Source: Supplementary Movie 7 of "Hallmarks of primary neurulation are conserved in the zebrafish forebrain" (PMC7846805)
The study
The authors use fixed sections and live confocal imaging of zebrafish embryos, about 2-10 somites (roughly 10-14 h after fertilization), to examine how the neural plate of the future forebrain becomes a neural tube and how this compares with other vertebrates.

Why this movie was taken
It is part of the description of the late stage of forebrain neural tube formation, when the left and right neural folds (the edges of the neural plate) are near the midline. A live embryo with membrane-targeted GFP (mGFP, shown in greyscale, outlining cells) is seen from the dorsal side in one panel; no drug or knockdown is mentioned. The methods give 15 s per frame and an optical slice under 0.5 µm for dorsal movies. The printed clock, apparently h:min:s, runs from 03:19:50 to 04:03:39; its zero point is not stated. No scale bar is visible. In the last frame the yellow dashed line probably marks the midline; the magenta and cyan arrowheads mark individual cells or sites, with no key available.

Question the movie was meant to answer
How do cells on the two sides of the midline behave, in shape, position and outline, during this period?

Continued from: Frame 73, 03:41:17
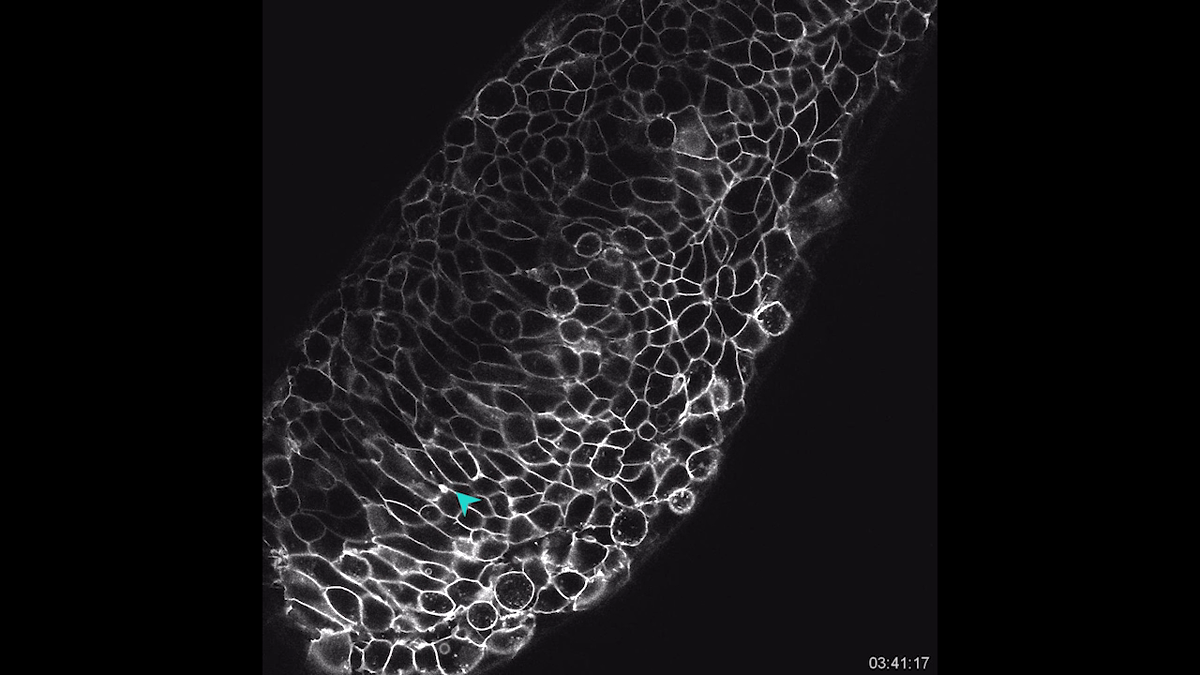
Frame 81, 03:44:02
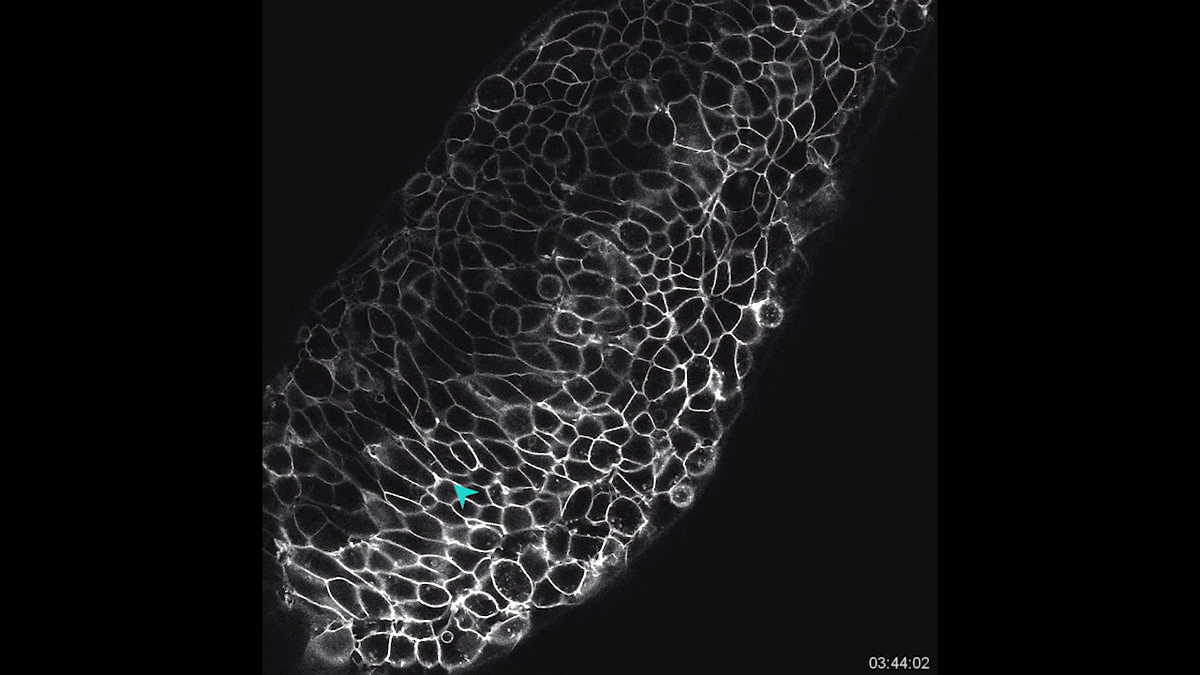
Strongly labelled medial ends now throw out ragged membrane at two places along the midline. Beside the marked cell, folds condense by about 03:43:40 into a dense tuft pressed against the dim side. Farther along the midline, another cell end flattens over its neighbours and then carries short, branched spikes. Such changing, branched outlines look like active protrusions, and show that the behaviour is not unique to one cell; an F-actin marker would be needed to prove it. The marked spindle itself stays narrow and drifts obliquely with the whole tissue, and the spot at its lateral end tapers into a junction between neighbours.

Near the midline, the two recent daughters lose their crisp round outlines and give way to hazy, irregular membrane. They are probably flattening after mitosis or leaving the slice, which one plane cannot separate.

In the flank beside the large spotted cell, convoluted membranes and rings appear around a dark gap, change repeatedly, then partly clear. This fits continued blebbing or fragment shedding, though cell death remains a guess. The spotted cell stays round. A second large, finely spotted cell, on the far side of this gap, ends egg-shaped without a furrow, so it may be starting to elongate for division.

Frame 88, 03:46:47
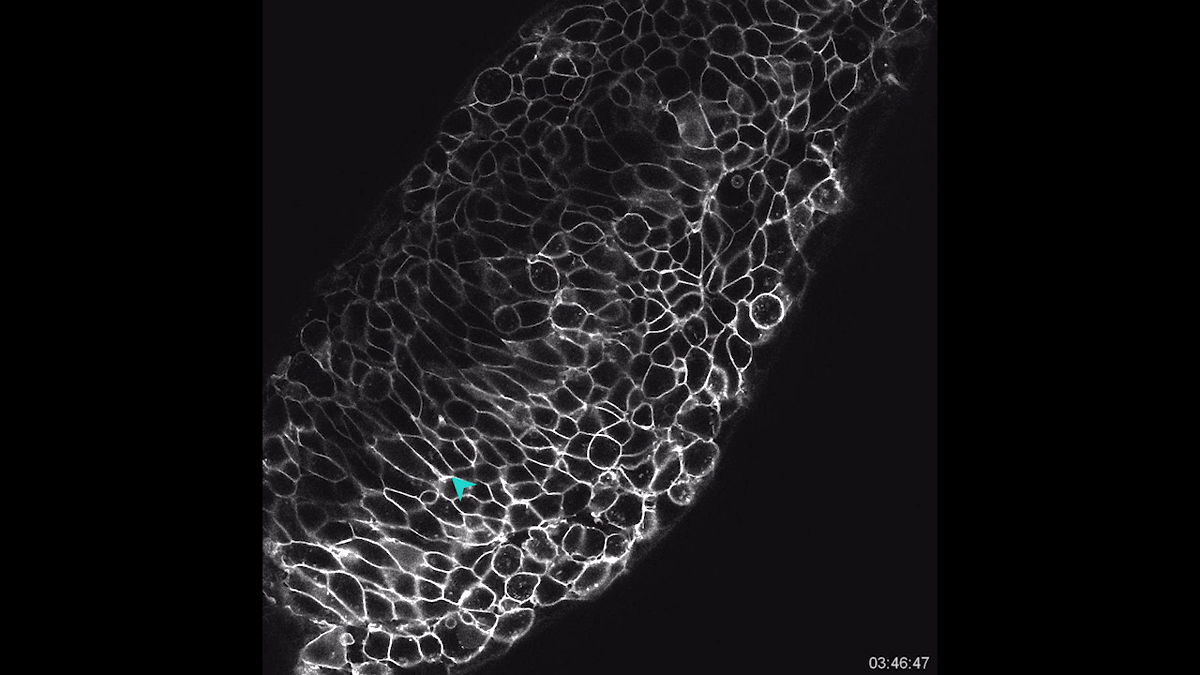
The second large spotted flank cell divides, so its egg shape at 03:44:02 was the start of elongation. It is longer by 03:44:24, waisted by about 03:45 and two touching round cells by 03:45:41. Fine bright spots appear in both daughters, as expected if they are vesicles shared out at cleavage. The spotted cell followed from the beginning is not this one; it stays round and undivided. Nearer the midline, a polygonal cell becomes a crisp, larger circle by about 03:46 and stays so, probably rounding for its own mitosis, though no furrow has formed.

The protrusive tuft beside the marked cell shrinks to a small pointed corner by 03:46:47, and the branched spikes farther along the midline also collapse after about 03:45:19, so each burst lasts only minutes. Just below that second site, the remaining round cell near the midline starts to become egg-shaped, with its narrower end toward the dim side.

Beside the daughters, the convoluted membrane flares, then becomes a crumpled outline and finally a rounder, spotted profile. That favours an intact, blebbing cell at changing depth over steady fragmentation, although I cannot prove it is one cell throughout. Division in the flank does not visibly disturb the parallel spindles.

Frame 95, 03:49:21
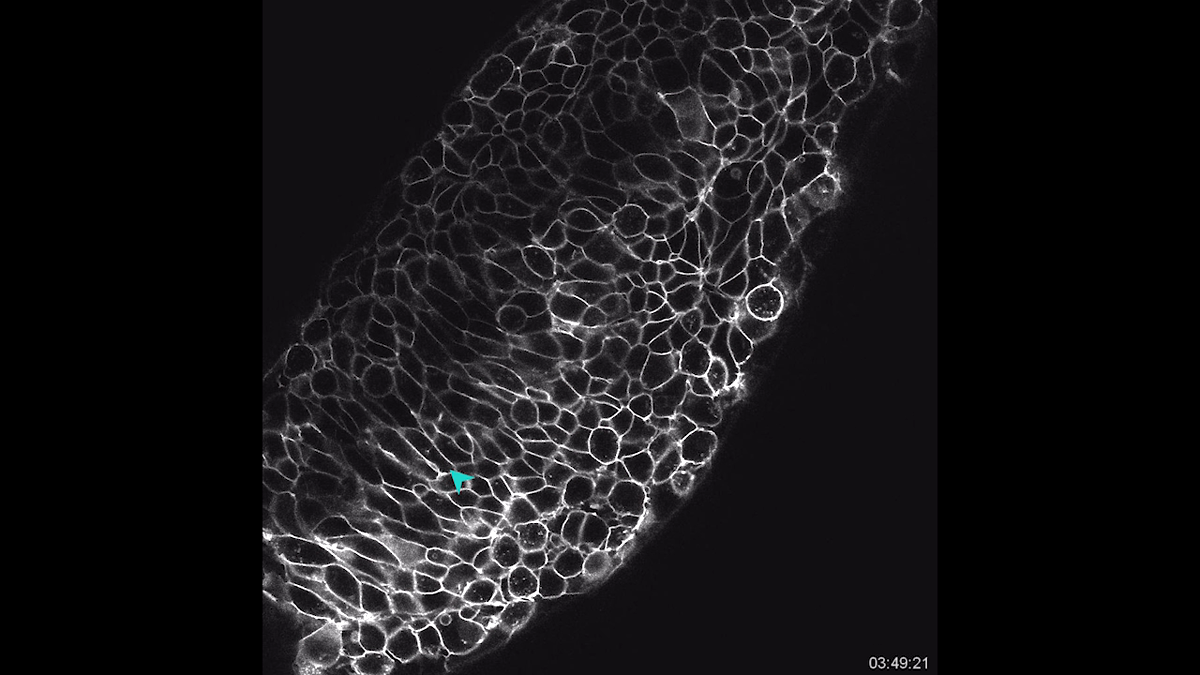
A round cell near the midline changes into an oval that points across it, without dividing. Its narrower end lies among bright, ragged membrane toward the dim side, so this cell is probably taking on the spindle form of its neighbours, not rounding for mitosis. Beside the marked spindle, the strongly labelled medial end is smooth for a minute or two, then is ragged again by 03:49:21, another burst of probable protrusion. The marked cell keeps its shape while the tissue drifts.

On the dim side just lateral to these spindles, a grainy patch resolves by about 03:48 into a round outline that persists, probably a cell rounding or entering the slice.

On the dimmer flank, a large round cell at the tissue edge becomes clearly oval and is slightly indented by 03:49:21. The spotted cell elongated like this before dividing, so this is probably the start of cleavage. The crisp circle nearer the midline instead becomes slightly smaller and more angular, which weakens my guess that it was entering mitosis.

The two spotted daughters stay rounded and adjacent. Beside them, the formerly crumpled cell remains a rounded, spotted profile throughout, further support for an intact cell and not one breaking apart.

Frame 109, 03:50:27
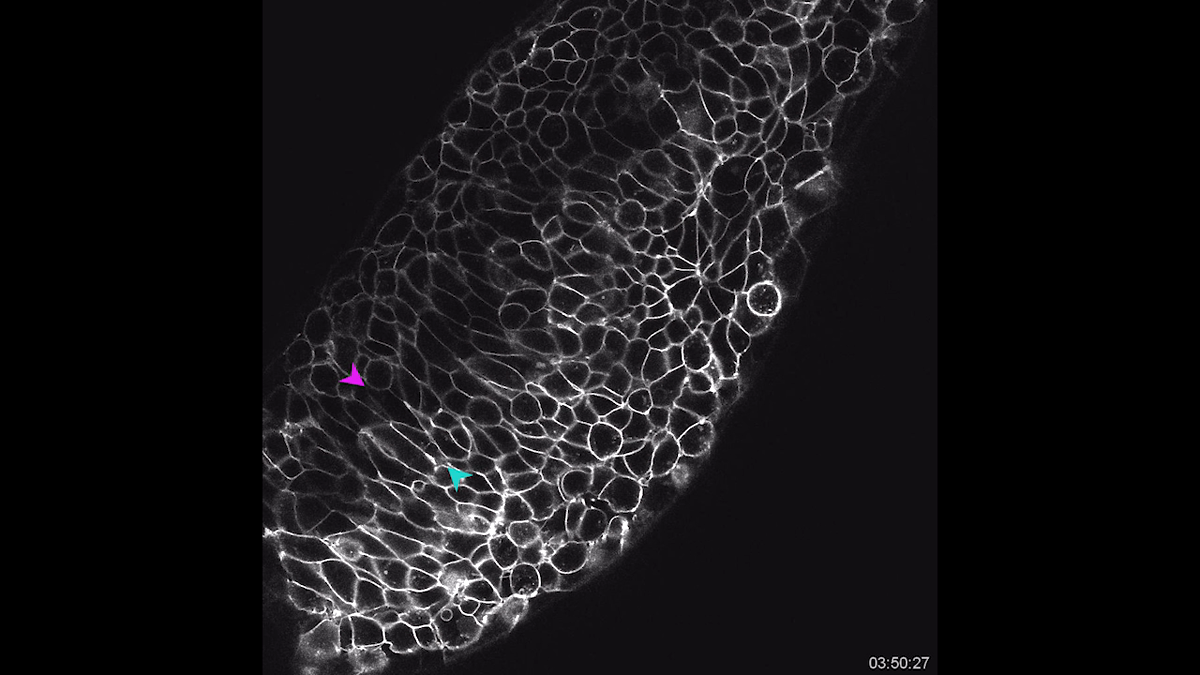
The authors now mark a second stretched neural cell, on the dimmer side, and it lies almost parallel to the first with its medial tip wedged between strongly labelled spindles. Both arrowheads sit at their cells' lateral ends and point toward the midline. The two medial tips overlap by about a third of a spindle's length, whereas at 03:33:13 the first cell's tip barely overlapped the dim cell facing it. Cells from the two sides are therefore probably interdigitating, although neither visibly advances in this minute and sliding could partly reflect a different cut through slanted cells.

At the medial end of the strongly labelled neighbour, a bright corner opens into a loop of membrane over the dim side, a further probable protrusion.

On the dimmer flank, the indented oval cell is now two round cells along its former long axis, so it has divided; the last stage of the furrow falls between frames.

Between 03:49:54 and 03:50:27 many flank outlines change together and haze spreads at the tissue edge, so the slice is probably cutting a different depth. The dimming of the mGFP-rich spot at the first cell's lateral end may reflect this too.

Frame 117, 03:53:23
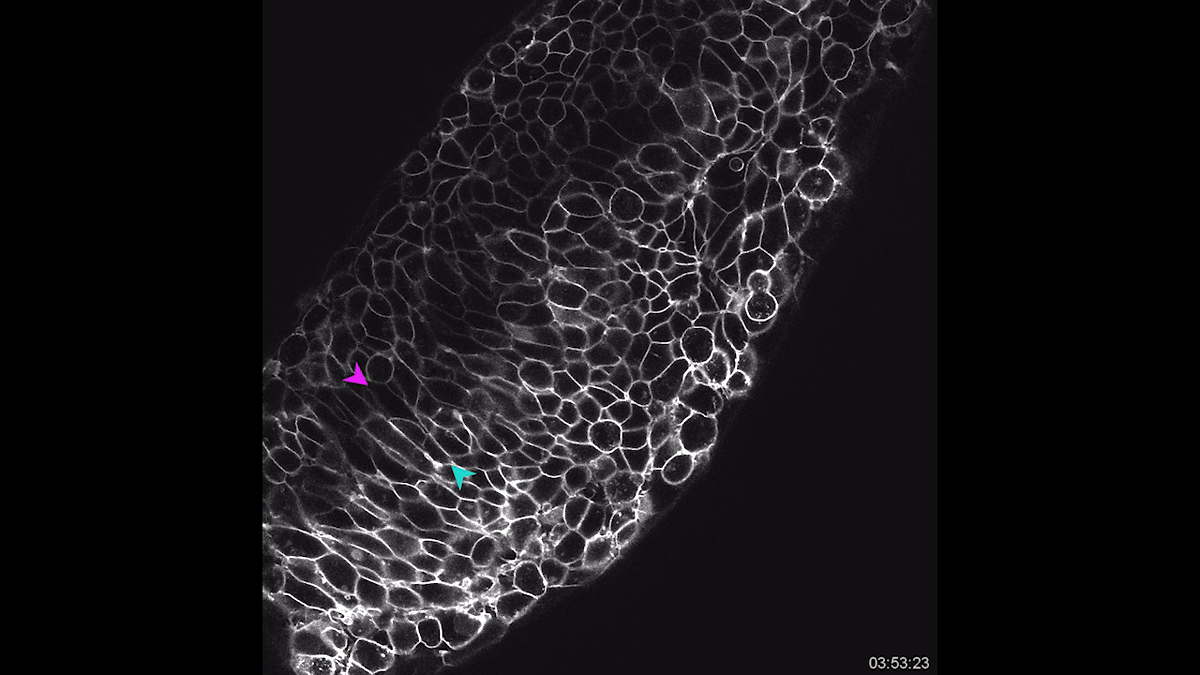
A round, spotted cell at the outer edge of the better-labelled flank divides. It is still a single circle at 03:51:55, elongates by 03:52:17, and by 03:53:01 has a clear furrow between a smaller and a larger round part. The unequal sizes could mean that the daughters lie at different depths. Its edge position leaves open whether it is neural or surface ectoderm.

At the midline, the loop of membrane beside the first marked cell spreads into a thin veil over the dim side, thins to a narrow process by 03:51:33 and has largely gone by 03:52:17, so this extension lasts about two minutes. Farther along, the cell that changed from round to oval now tapers to a bright, ragged medial tip, completing a change to spindle form without division.

The two marked spindles drift the same way at their lateral ends, which keep their spacing, and their medial tips stay overlapped, so the interlocked arrangement persists without visible further sliding. The mGFP-rich spot at the first cell's lateral end is bright again, as a changing junction or depth would allow.

Along the flank, hazy profiles become crisp rounded outlines while a sharply cut neighbour turns grainy, so the curved tissue is probably shifting unevenly in depth.

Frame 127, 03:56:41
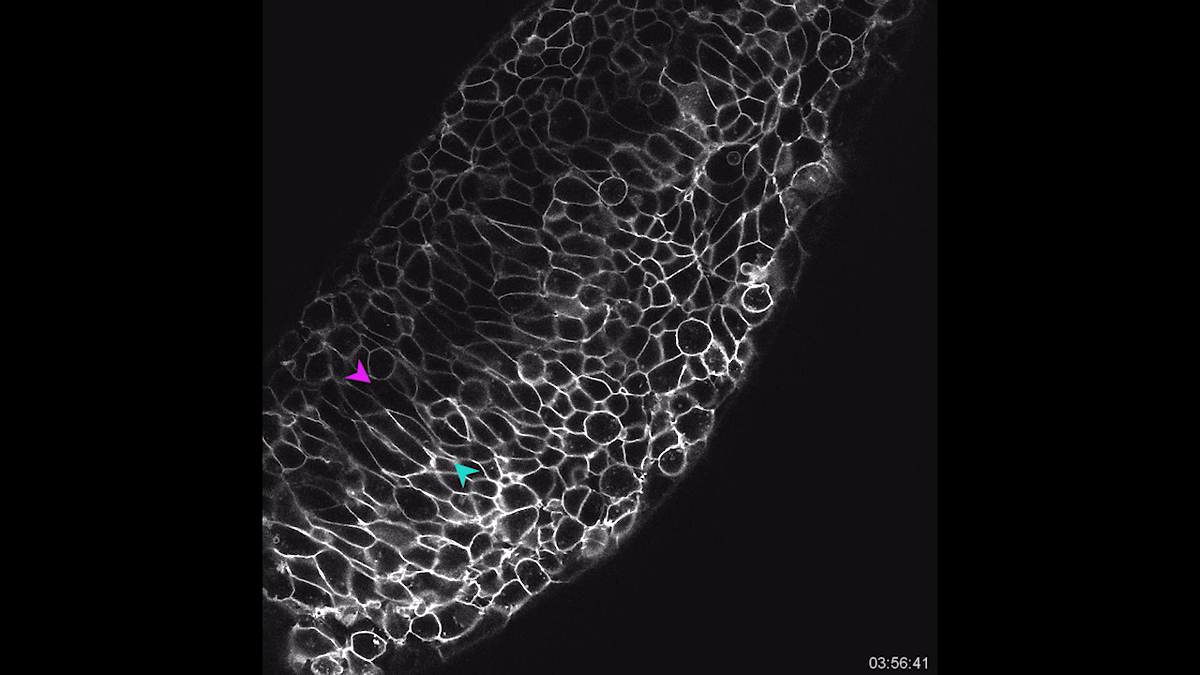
The dividing edge cell completes its split: its two parts are separate circles by about 03:54. The smaller daughter then breaks into irregular bright membrane with ring-like blebs by 03:55:57, and the larger raises a small bleb. Cells often bleb as they finish dividing, so this does not count against division, although the smaller one may also be slipping out of the slice.

The better-labelled flank moves partly toward the midline by about a quarter of a cell width, while the dimmer flank hardly follows. It adds to a slow trend, since the two flanks are now about 5% closer than at 03:19:50. The amount is small, so rolling or settling of a curved tissue could contribute.

The two marked spindles keep the same spacing between their lateral ends, but the narrow dim gap beside the first cell's medial half begins to open, as if a dim cell's end were pushing farther between the strongly labelled ones. The spot at the first cell's lateral end thins into a narrow junction. Farther along the midline toward the better-labelled end, strongly labelled medial ends also become ragged, so protrusion is not confined to the marked group. Several edge cells shrink or turn hazy, probably from changing depth.

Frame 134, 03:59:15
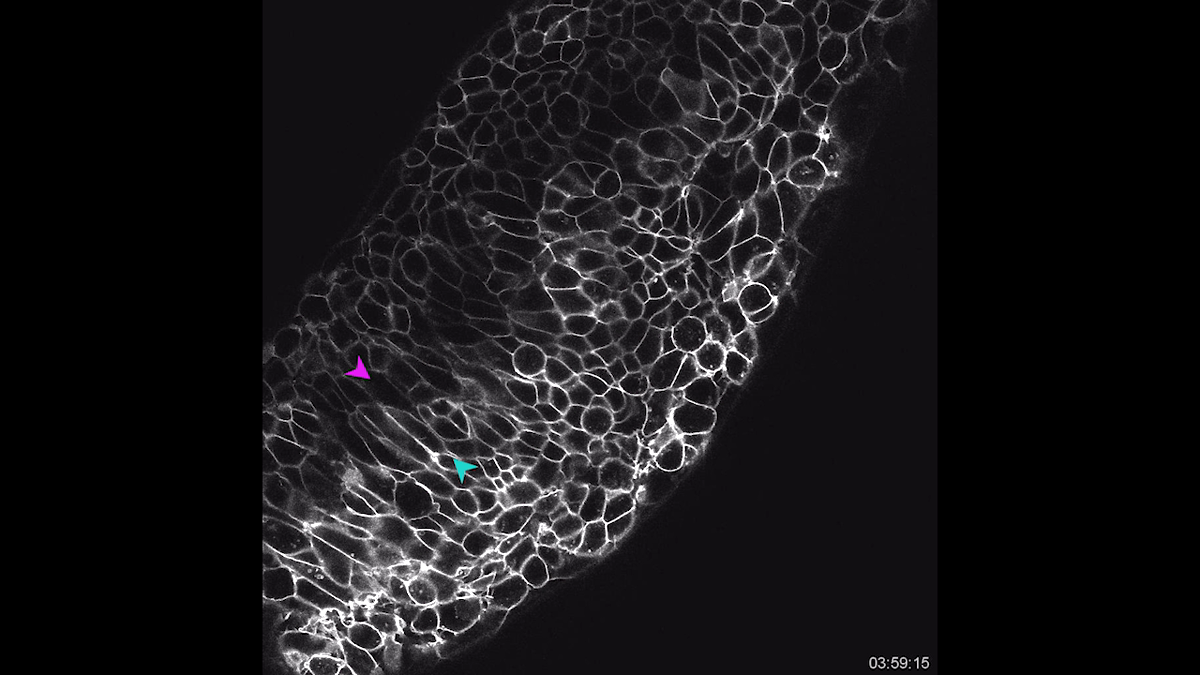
Cells of the two sides now interlock clearly at the midline. A dim cell's pointed end lies between the first marked spindle and its strongly labelled neighbour, past the marked cell's medial tip by more than half a spindle's length at 03:58:09, about double the overlap at 03:50:27. The lateral ends keep their spacing, so the change lies in the medial ends reaching past one another, as interdigitation requires, although a shift in depth through slanted cells could exaggerate it. Nearby along the midline, a strongly labelled medial end keeps a bright, ragged front over the dim side. The flanks themselves do not measurably come closer in this interval.

On the better-labelled flank, a cell among the stretched ones becomes larger and rounder and carries a small bleb by about 03:58:53. It is perhaps rounding for mitosis, though the bleb may also reflect a new depth. Nearer the midline, a hazy cell becomes a crisp circle within half a minute and stays so, more likely entering the slice than rounding that fast.

Both daughters at the edge regain smooth outlines, so their blebbing was transient and not damage. Convoluted membranes just inside the edge keep changing, perhaps protrusions between tissue layers.

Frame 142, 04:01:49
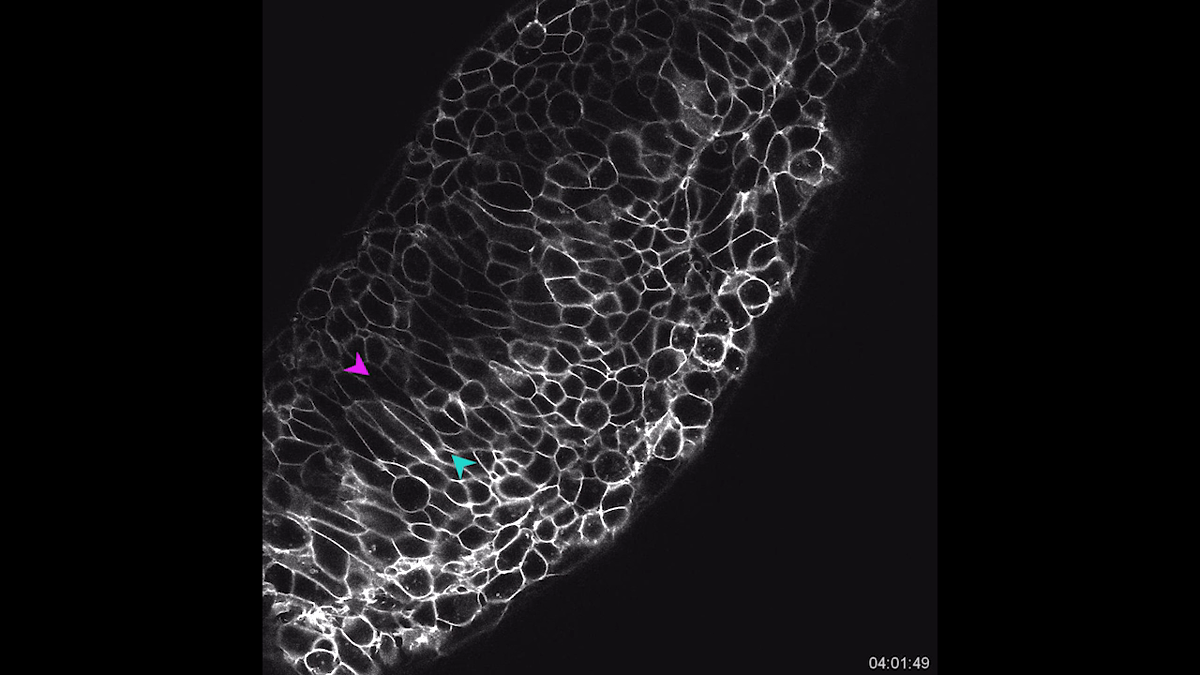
The interlocked spindles at the midline hold their arrangement: a dim pointed end still lies deep beside the first marked cell, and the medial tips stay overlapped by more than half a spindle's length. The cells are not visibly sliding farther in these minutes. The compact mGFP spot at the first marked cell's lateral end spreads into a short bright line along the cell-cell contact, so it behaves like a changing junction or overlapping membranes. The membrane raggedness beside the marked tips has subsided, while strongly labelled ends nearer the better-labelled end remain frilled over the dim side, so protrusion continues there.

Beside the marked group, the enlarged cell loses its small bleb and becomes a smooth circle, which strengthens the mitotic-rounding reading, although it has no furrow yet. Nearer the midline, the crisp circle holds until about 04:00:43, enlarges, then gives way to a longer, hazy profile by 04:01:27. It is probably elongating to divide, but no clear pair of daughters is resolved. A hazy neighbour meanwhile sharpens into a small circle, probably entering the slice. At the edge, spotted cells trade size and sharpness, as uneven depth changes would produce.

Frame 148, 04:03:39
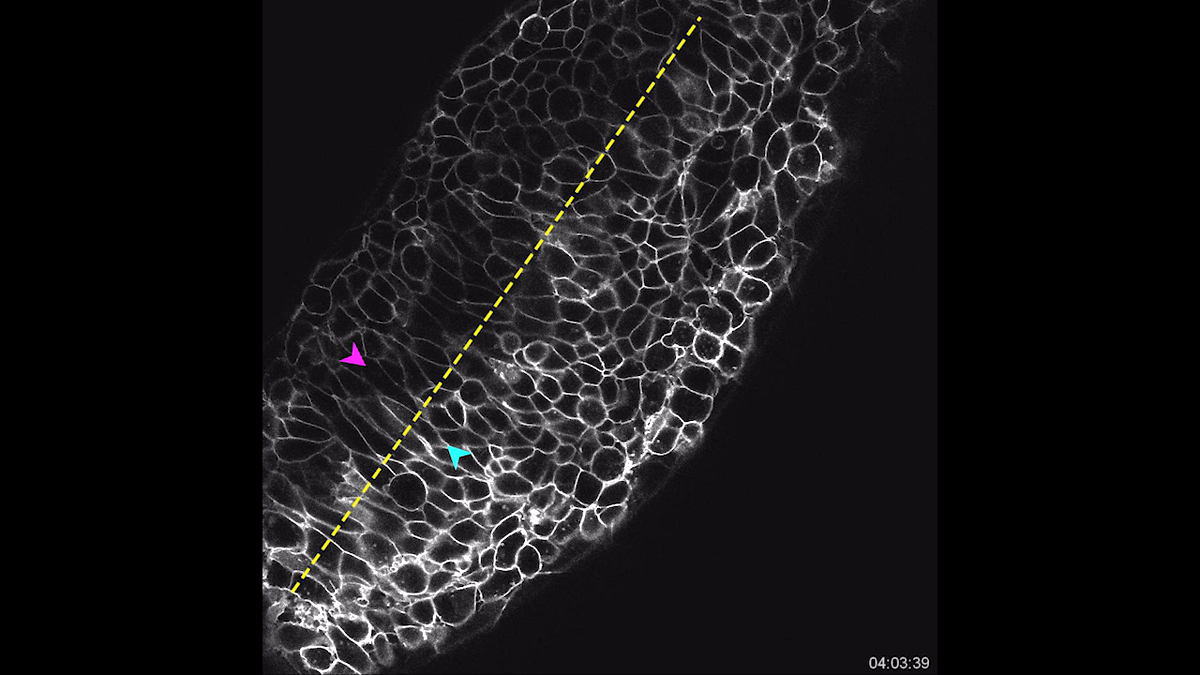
The neural cells near the midline remain long, parallel spindles, and the authors' final midline runs through their interlocked medial ends. The first marked cell's medial tip lies beyond the line on the dimmer side by about half a spindle's length, while the dim pointed end beside it lies slightly past the line the other way. Cells of both sides therefore probably lie across the midline. The overlap built up from almost nothing at 03:33:13 to more than half a spindle, while the lateral ends only drifted together. The line itself is a guide, since it has been redrawn and moved less than the tissue beneath it. At the better-labelled end of the midline, strongly labelled cell ends stay ragged over dim neighbours, so protrusion is still going on.

On the better-labelled side near the midline, the elongated hazy profile becomes two adjoining round profiles by 04:02:11, one smaller. They stay paired as the larger sharpens, so it has almost certainly divided, although no furrow was resolved. The enlarged round cell beside the marked group shows a brief corner, then smooths again and has not divided by the end.

In the flank, convoluted bright membrane appears from about 04:02:55, probably blebbing or a depth change, while surrounding cells stay connected.

